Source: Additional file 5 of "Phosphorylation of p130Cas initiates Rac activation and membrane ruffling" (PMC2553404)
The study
The authors force a Src-type tyrosine kinase to bind and phosphorylate one chosen substrate in cultured cells, using matching artificial binding segments. They ask what phosphorylation of p130Cas, an adaptor protein found at focal adhesions and implicated in cell migration, does to the cells.

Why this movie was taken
It is the control for a companion movie of mouse embryonic fibroblasts lacking p130Cas. The cell here is a fibroblast from wild-type littermates, transfected only with GFP-actin (green, marks actin), with no forced kinase-substrate pair. It was kept at 37°C in normal growth medium without phenol red and filmed live by confocal microscopy about 24 h after transfection. Single panel, one cell; five to six z-slices, each about 0.6 µm thick, were combined. Cells were imaged for about 20 min; the file has 50 frames. The exact frame interval is not stated, and no clock or scale bar is visible in the frames supplied.

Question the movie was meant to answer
How do the cell edge and the actin structures behave over time in a fibroblast that has normal p130Cas?

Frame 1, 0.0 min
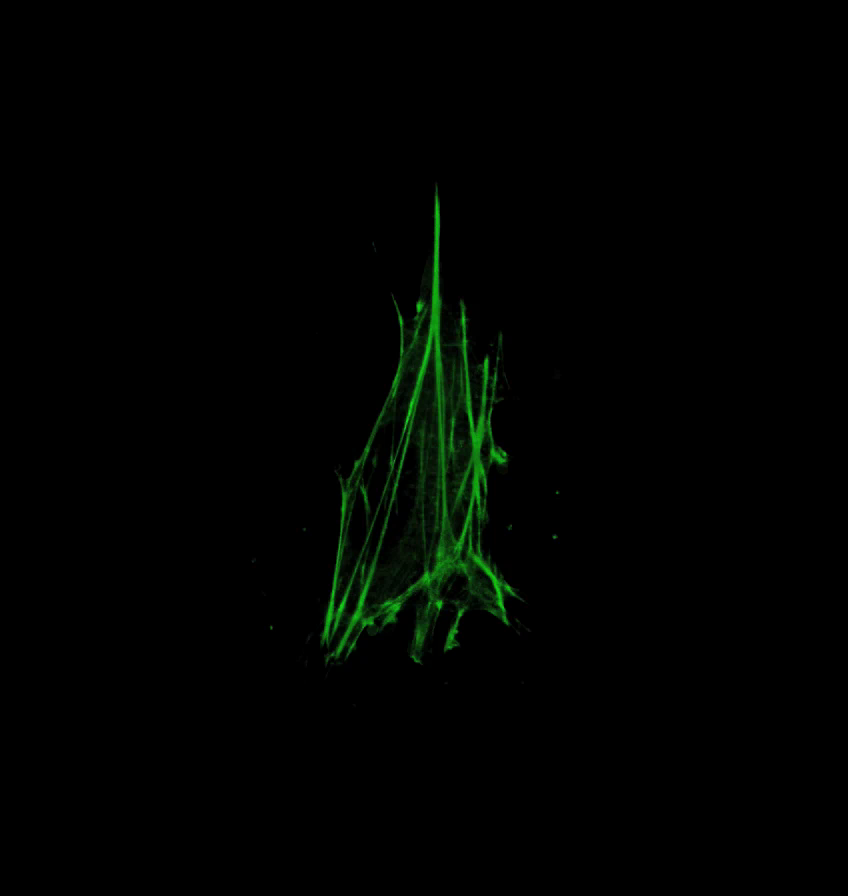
This wild-type fibroblast holds itself under tension between its attachments to the dish, with actin arranged mainly for pulling and only locally for pushing out the edge. GFP-actin joins the cell's own filaments, so its signal marks where filaments are dense: long, straight stress fibers run the length of the cell, and several converge into one tapered process. In fibroblasts generally, myosin II contracts such bundles and focal adhesions anchor their ends. Adhesions are unlabelled here, but the fibers' abrupt ends at the cell's corners probably mark them. The inward-curving edges between those points fit a contractile cortex slung between anchors.

At the broad end, a denser actin meshwork gives rise to short, separate protrusions with bright, ragged tips, probably small ruffles where filaments are assembling. A similar tuft sits on one flank. This end may be the front and the tapered process a tail, but one frame cannot show direction.

From other work, Src-family kinases phosphorylate p130Cas at adhesions, which then recruits Crk and DOCK180 to activate Rac and drive branched actin assembly. With p130Cas present and no forced phosphorylation, this cell gives the baseline: how much its edge extends, ruffles and retracts while the stress fibers persist.

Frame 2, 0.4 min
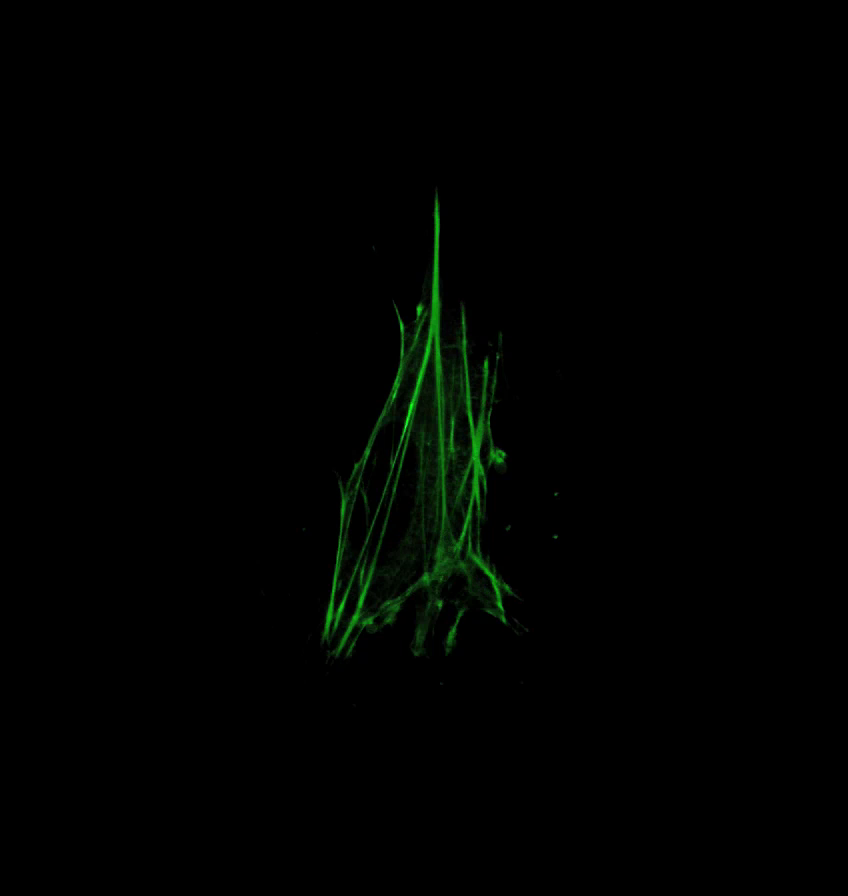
The fibroblast remodels the thin protrusions at its broad end within about half a minute, while its load-bearing bundles hold. The central protrusion loses the dense actin rim at its tip and ends slightly closer to the cell body. Its neighbour stays about as long but loses its ragged side fold and becomes a smoother strand. Both changes suggest that filaments at these tips are disassembling faster than they are replaced, or that small ruffles have folded back. Signal also dims slightly across the cell, so a focus shift could account for part of the fading, though less easily for the changed tip shapes.

The stress fibers keep their courses and end points, suggesting that their anchorage and tension are largely unchanged. In other cells, branched networks at the edge turn over within tens of seconds, whereas bundled, crosslinked fibers last for many minutes; this contrast fits that difference. The flank tuft reshapes only a little, and no net advance of the cell is visible yet.

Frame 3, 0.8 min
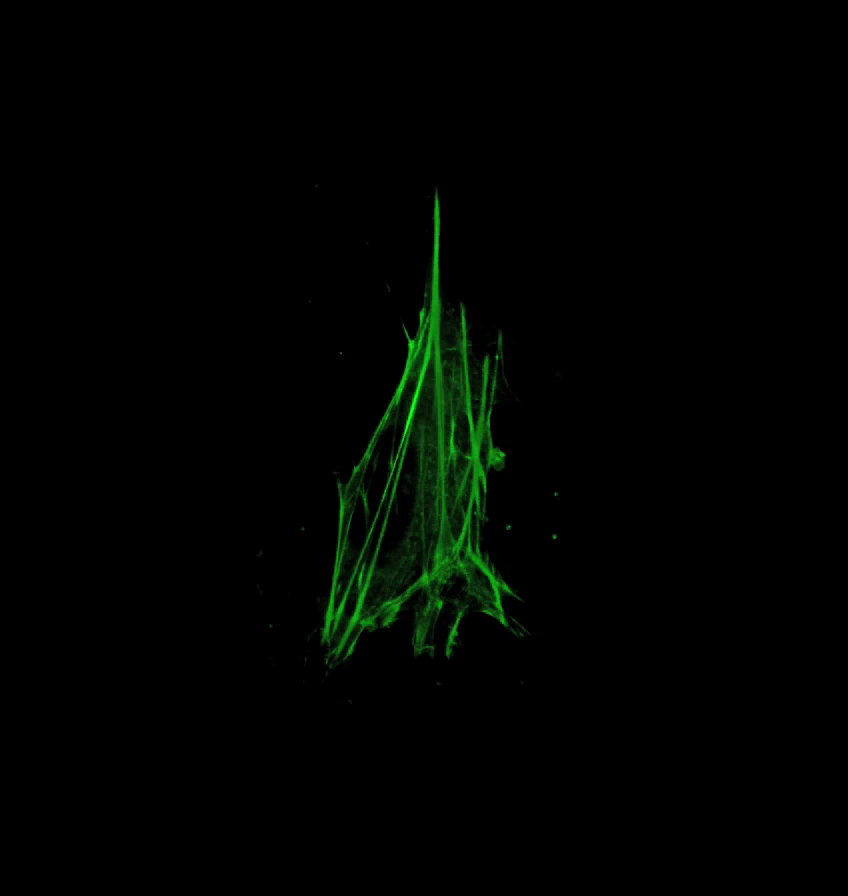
The fibroblast pulls in one side edge near the base of its tapered process, probably because a small attachment there has slipped or let go under tension. At 0.4 min a thin actin spike held this edge outward. Now the spike is shorter, and its base has moved inward and toward the broad end, where it meets the edge bundle at a brighter, compact node. A faint streak beyond the cell, in line with the spike, may be a remnant left on the dish. Myosin-driven contraction of the edge bundle would explain both the inward movement and the gathered actin, though neither myosin nor adhesions are labelled.

The tapered tip and main stress fibers stay put, so the release is local and the other anchors still hold.

At the broad end, the central protrusion again shows a dense actin rim, while faint structures elsewhere also brighten; the earlier fading was therefore probably partly focus, and the disassembly I suggested is less certain. There is still no clear net advance.

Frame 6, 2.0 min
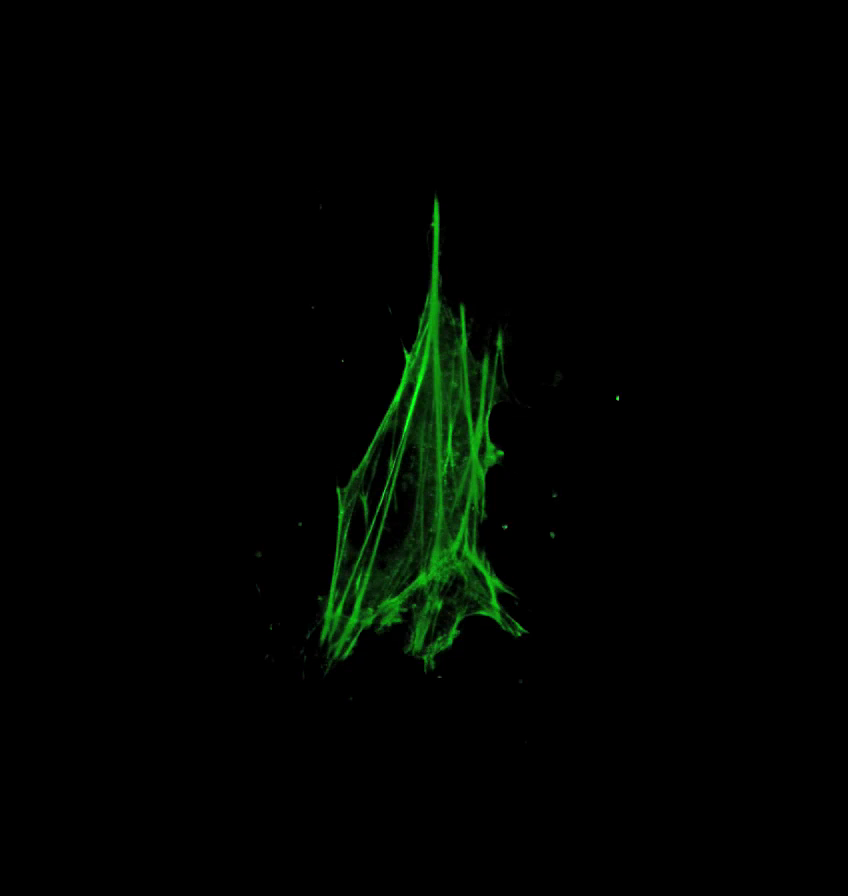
The fibroblast joins its two separate broad-end protrusions into one actin-rich edge, its clearest outgrowth so far. Faint actin patches appear between their tips, then a continuous rim spans the gap by about 1.6 min. By 2.0 min the rim is dense and ragged, faint actin fills behind it, and a small tuft extends beyond both former tips. Branched assembly, probably Arp2/3-driven, would explain this pace, although thin membrane may already have spanned the gap with too little actin to see; the stress fibers also brighten by about a fifth, so focus may help reveal it. The ragged rim suggests ruffling.

The side edge near the tapered process keeps pulling in: its node slides toward the broad end as the spike shortens. The faint streak moves with it, so it is probably a tethered retraction fiber rather than the fixed remnant I proposed.

The main stress fibers hold, so local protrusion has not required dismantling the contractile framework. The tapered tip ends about 1% of the cell's length closer to the body while a neighbouring fiber end stays put, so the process may be starting to shorten.

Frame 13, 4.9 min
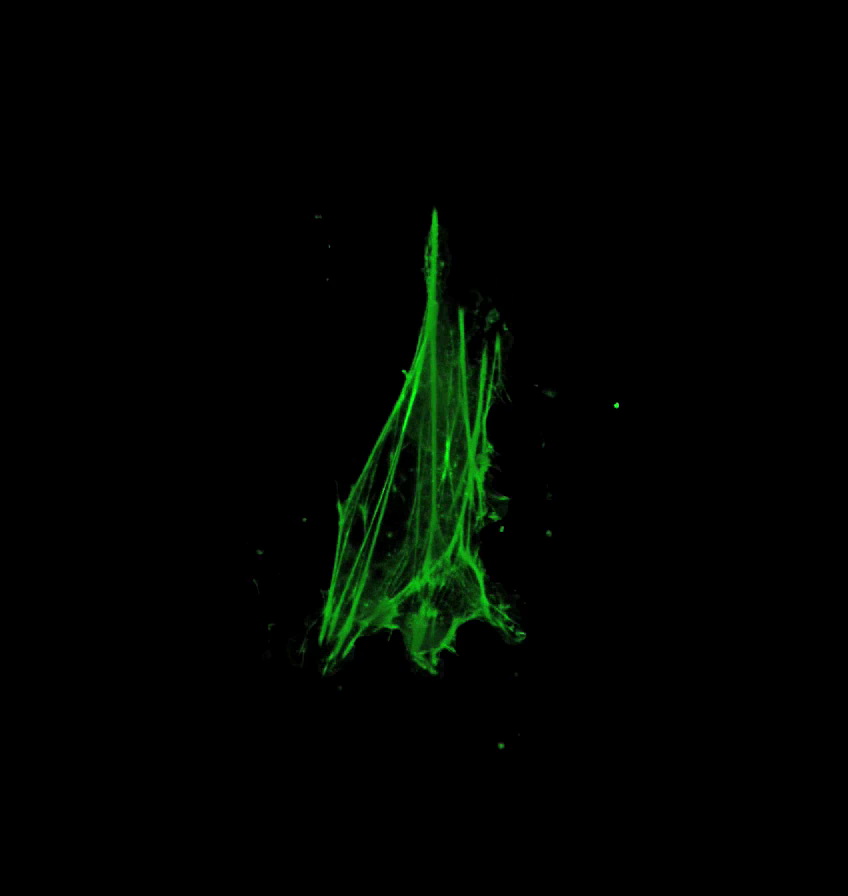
The fibroblast now extends thin actin-rich edges at several separate sites while its stress fibers hold. From about 3.3 min, and more clearly after 4.1 min, faint lacy actin appears along the tapered process and beyond the neighbouring fiber ends. Ruffle-like folds spread along the flank and at the far corner of the broad end. A focus change could reveal some faint membrane, but the fibers' brightness is now steady and the flank's folds grow. These sites probably share local Rac-driven branched assembly; p130Cas at nearby adhesions could contribute, but neither activity is visible here.

At the broad end, the ragged rim becomes a scalloped sheet by 3.3 min, then gathers into a dense tip without sustained advance. Beside it, another sheet spreads by 3.3 min and withdraws into a concave edge by 4.1 min, leaving dense actin behind, as when protrusion fails to anchor and contraction wins.

The tapered tip draws in by about another 2% of the cell's length while a neighbouring fiber end holds, as a tail under tension would. But protrusion around the same process means that the cell is probing several ways rather than clearly migrating.

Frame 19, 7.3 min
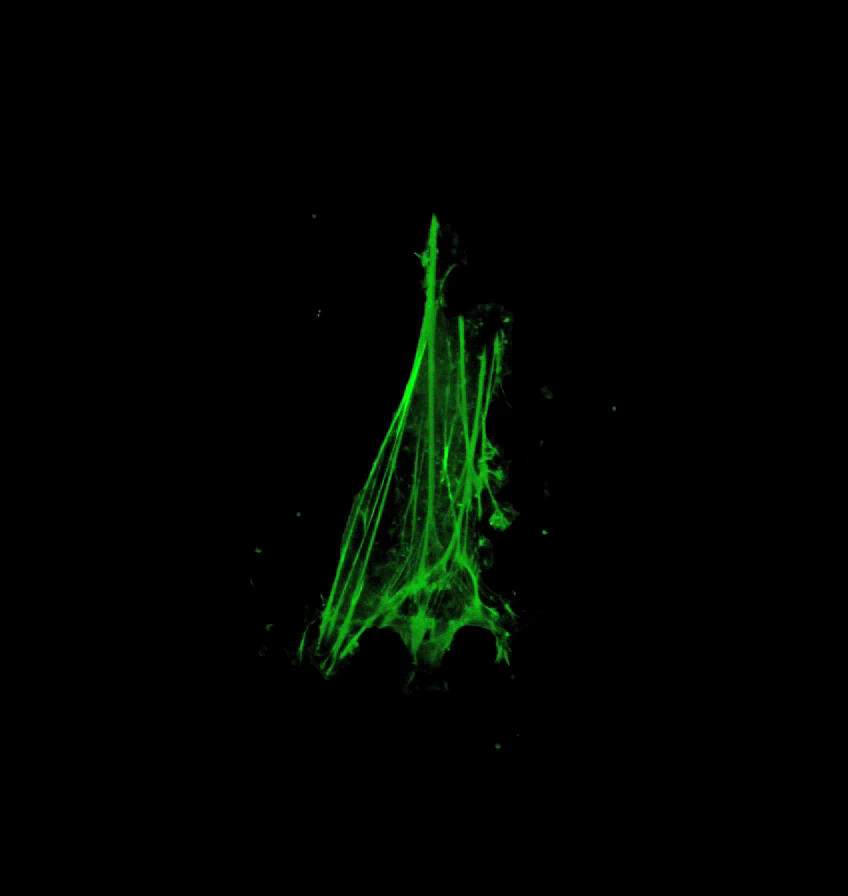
The fibroblast consolidates its contractile edges while still growing thin sheets from its anchored corners. Along the side edge, the retraction fiber disappears by 6.1 min and its node flattens into a smoother edge. Above the former node, the edge bundle moves inward and runs closer to its neighbour, as if a tethered cable had been freed and the two were zipping together under myosin-driven tension.

The tapered tip keeps drawing in slightly, yet the process fans a rounded sheet out from one side by 6.1 min. By 7.3 min this sheet is fading and a curved actin bundle stands out within it, probably a rib condensed from the sheet's filaments. A separate faint sheet links the next fiber ends.

At the broad end, ragged spikes beside the central protrusion give way to smooth inward arches, again suggesting that contraction dominates between anchors. The protrusion's dense rim thins into an arc, and faint actin appears beyond it from 6.1 min, so a thin sheet probably spread outward and left older filaments behind as a bundle.

The opposite flank's folds become a stalk with a widening, actin-rich head, probably a small lamellipodium fed by local branched assembly. Probing stays multidirectional, without clear migration.

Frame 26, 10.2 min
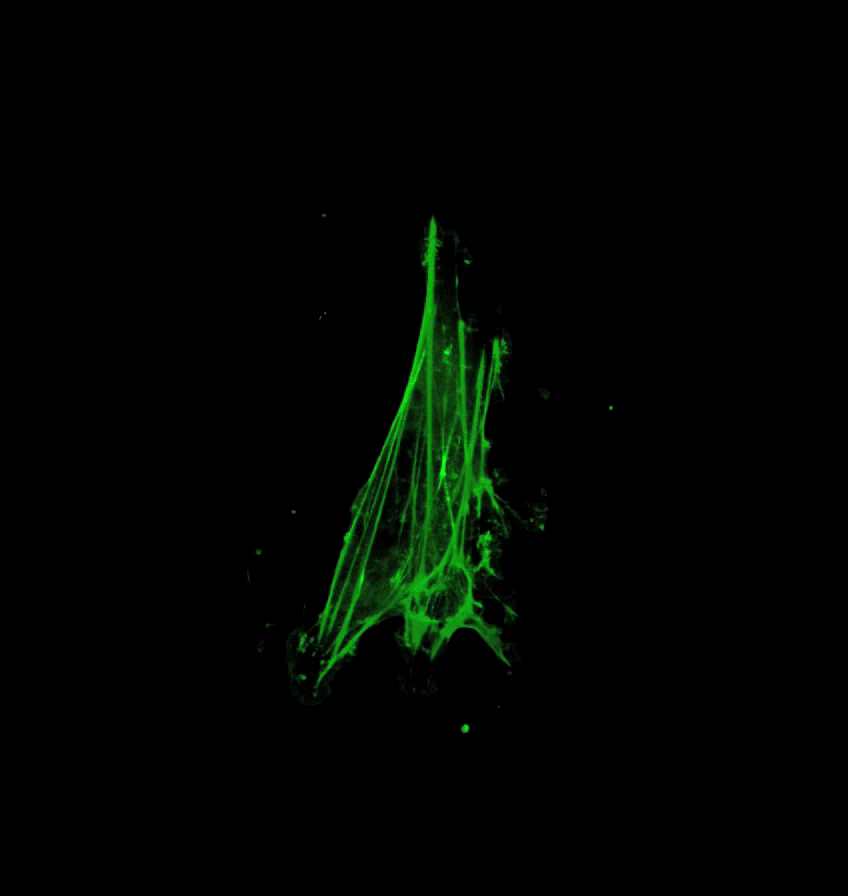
The fibroblast keeps cycling local protrusions, growing, spreading and withdrawing each on its own schedule while the same main stress fibers bear the load. On the flank, the stalk's dense head fans into a broad, thin sheet by 9.0 min, supporting the lamellipodium reading, then fades to scattered rim patches. Just below, a new actin cluster strengthens until about 9.8 min, then shrinks into an irregular stalk, probably a ruffle folding or losing filaments.

Beside the tapered process, one protrusion leaves something lasting. The curved bundle in its fading sheet straightens from 8.6 min, and by 10.2 min it is a thin strand continuous with the neighbouring fiber's end. Probably an adhesion held its outer part while tension pulled it straight. The sheet joining the next fiber ends, by contrast, withdraws between 8.2 and 9.0 min.

A lobed sheet widens beyond the fiber ends at one broad-end corner; dense spots inside it could be young adhesions or small ruffles. At the central protrusion, a web briefly fills alongside, then its edge pulls inward after 8.2 min and the protrusion splits into two prongs, as contraction between persisting anchors would produce. The sites stay unsynchronized, which argues for local control of assembly, and the cell makes no clear net advance.

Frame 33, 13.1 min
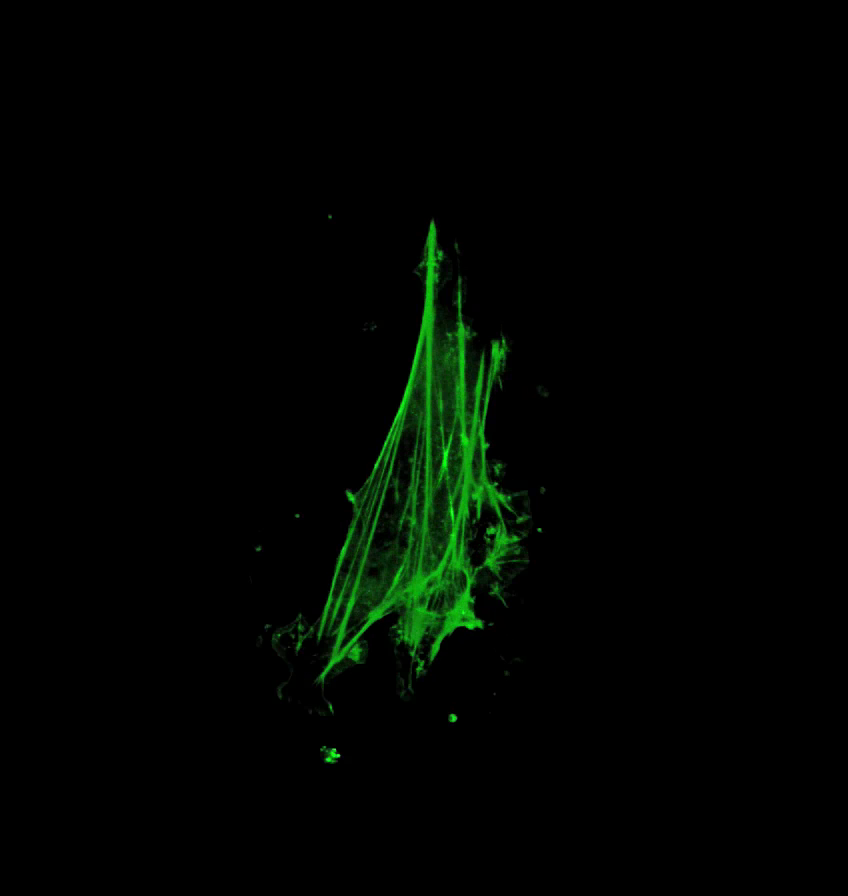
The fibroblast loses one of its broad-end anchors while building its widest flank protrusion so far. The outer limb thins at its tip by 10.6 min, blunts by 11.4 min and is a dense stub by 12.2 min, shortening by about 9% of the cell's length before it slows. It leaves a thin tether and faint remnants at its old tip, as retraction fibers do when a cell body pulls off its adhesions; the slowing suggests that remaining attachments took the load. The long stress fibers keep their ends, so the release is local.

On the neighbouring flank, the shrunken stalk regrows into ruffled clusters from 10.6 min, which merge into a fan with radiating actin ribs and a thin rim by 13.1 min. Growth starts before most of the recoil, so release alone probably did not trigger it; renewed branched assembly is likelier, with some filaments then bundling into ribs.

Beside the tapered process, the new strand reaches its full length by 11.4 min, about 15% of the cell's length beyond the fiber it extends, and brightens near its base. A sheet on the next fiber ends returns only briefly near 11.0–11.8 min. The opposite corner's sheet spreads into lobes separated by concave edges. Gains only slightly exceed losses, without clear migration.

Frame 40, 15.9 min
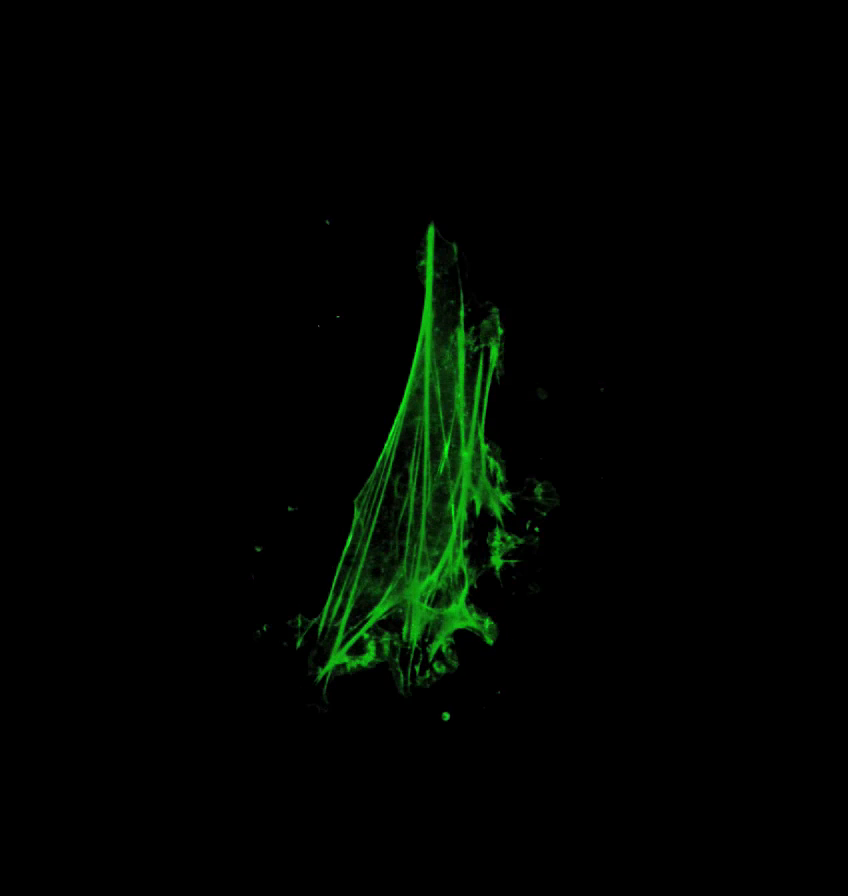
The fibroblast rebuilds protrusions where it had just retracted, and its flank fan overextends and breaks up. The fan spreads into a scalloped sheet by 13.9 min and pushes on to about 15.1 min, its rim becoming patchy. By 15.9 min only a compact, spiky actin core and a separate outer patch stand out. Actin assembly probably fell behind disassembly; thin membrane may still join them, too poor in actin to see.

At the broad end, the recoiled stub grows a blunt, ruffled tip, so losing its anchor did not stop local assembly. A patch beside the corner fibers becomes a dense arc, then extends toward the central protrusion, where curled, ring-like folds resemble circular ruffles. The same corner's lobed outer sheet has mostly withdrawn, leaving short spikes.

A sheet fills the gap between the tapered process and the new strand by 13.9 min and spills past the strand toward the next fiber end. By 15.9 min it has drawn back to an inward-curving edge strung between the two tips. The strand's tip holds its place, so it now probably serves as an anchor under tension. Ruffles build at the next fiber end. The main stress fibers hold, still without clear net migration.

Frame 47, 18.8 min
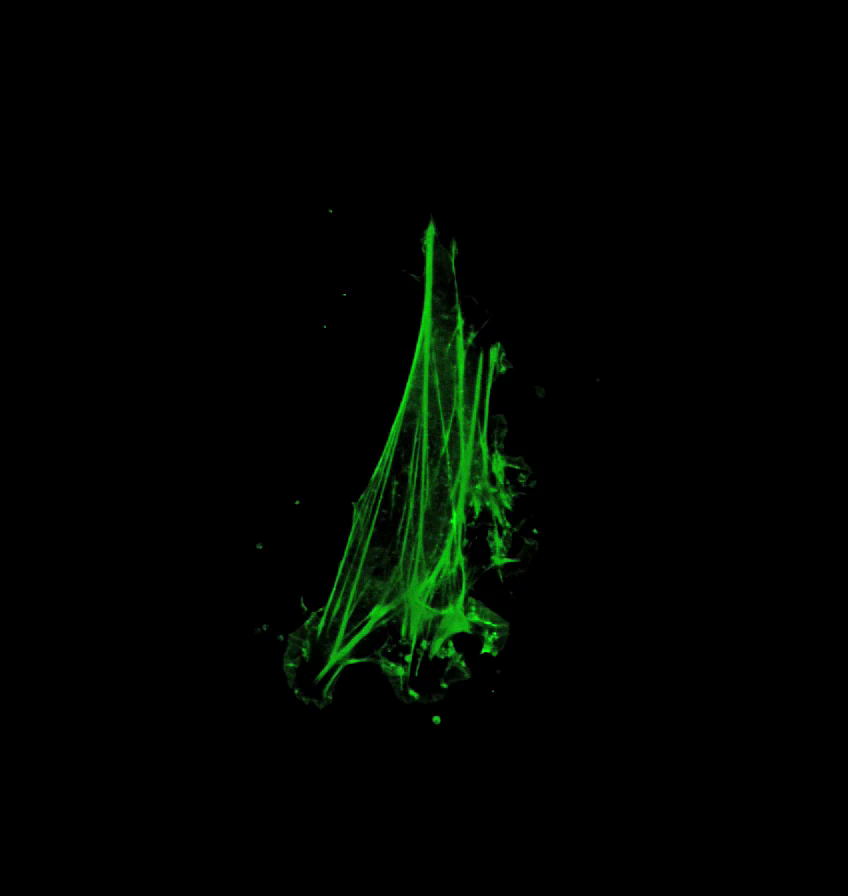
The fibroblast now spreads thin sheets around three broad-end sites, its most extensive protrusion there so far, while the same stress fibers carry the load. At the outer corner, separate spikes and patches give way to a continuous, ribbed fan beyond the fiber ends, visible in outline by 17.1 min and much wider by 18.0 min. Branched assembly probably drives it, with the anchored fiber ends providing a base.

Next to it, the dense actin arc shifts toward the central protrusion and merges with it by 17.1 min, leaving a smooth concave edge, as expected of a folding ruffle drawn along while contraction straightens the edge behind it. The central protrusion's ring-like folds clear as it rounds into a rimmed sheet, and the recoiled stub first concentrates actin, then sends out a thin sheet by 18.4 min.

Beside the tapered process, by contrast, the sheet at the next fiber end breaks up and mostly withdraws by 17.1 min, while the new strand thickens, as a bundle recruiting filaments under load would. The flank's outer patch fades, but small sheets start higher up the flank from 16.3 min. Protrusion thus leans toward the broad end without being confined to it; with the fiber ends largely fixed, this is spreading rather than demonstrated migration.

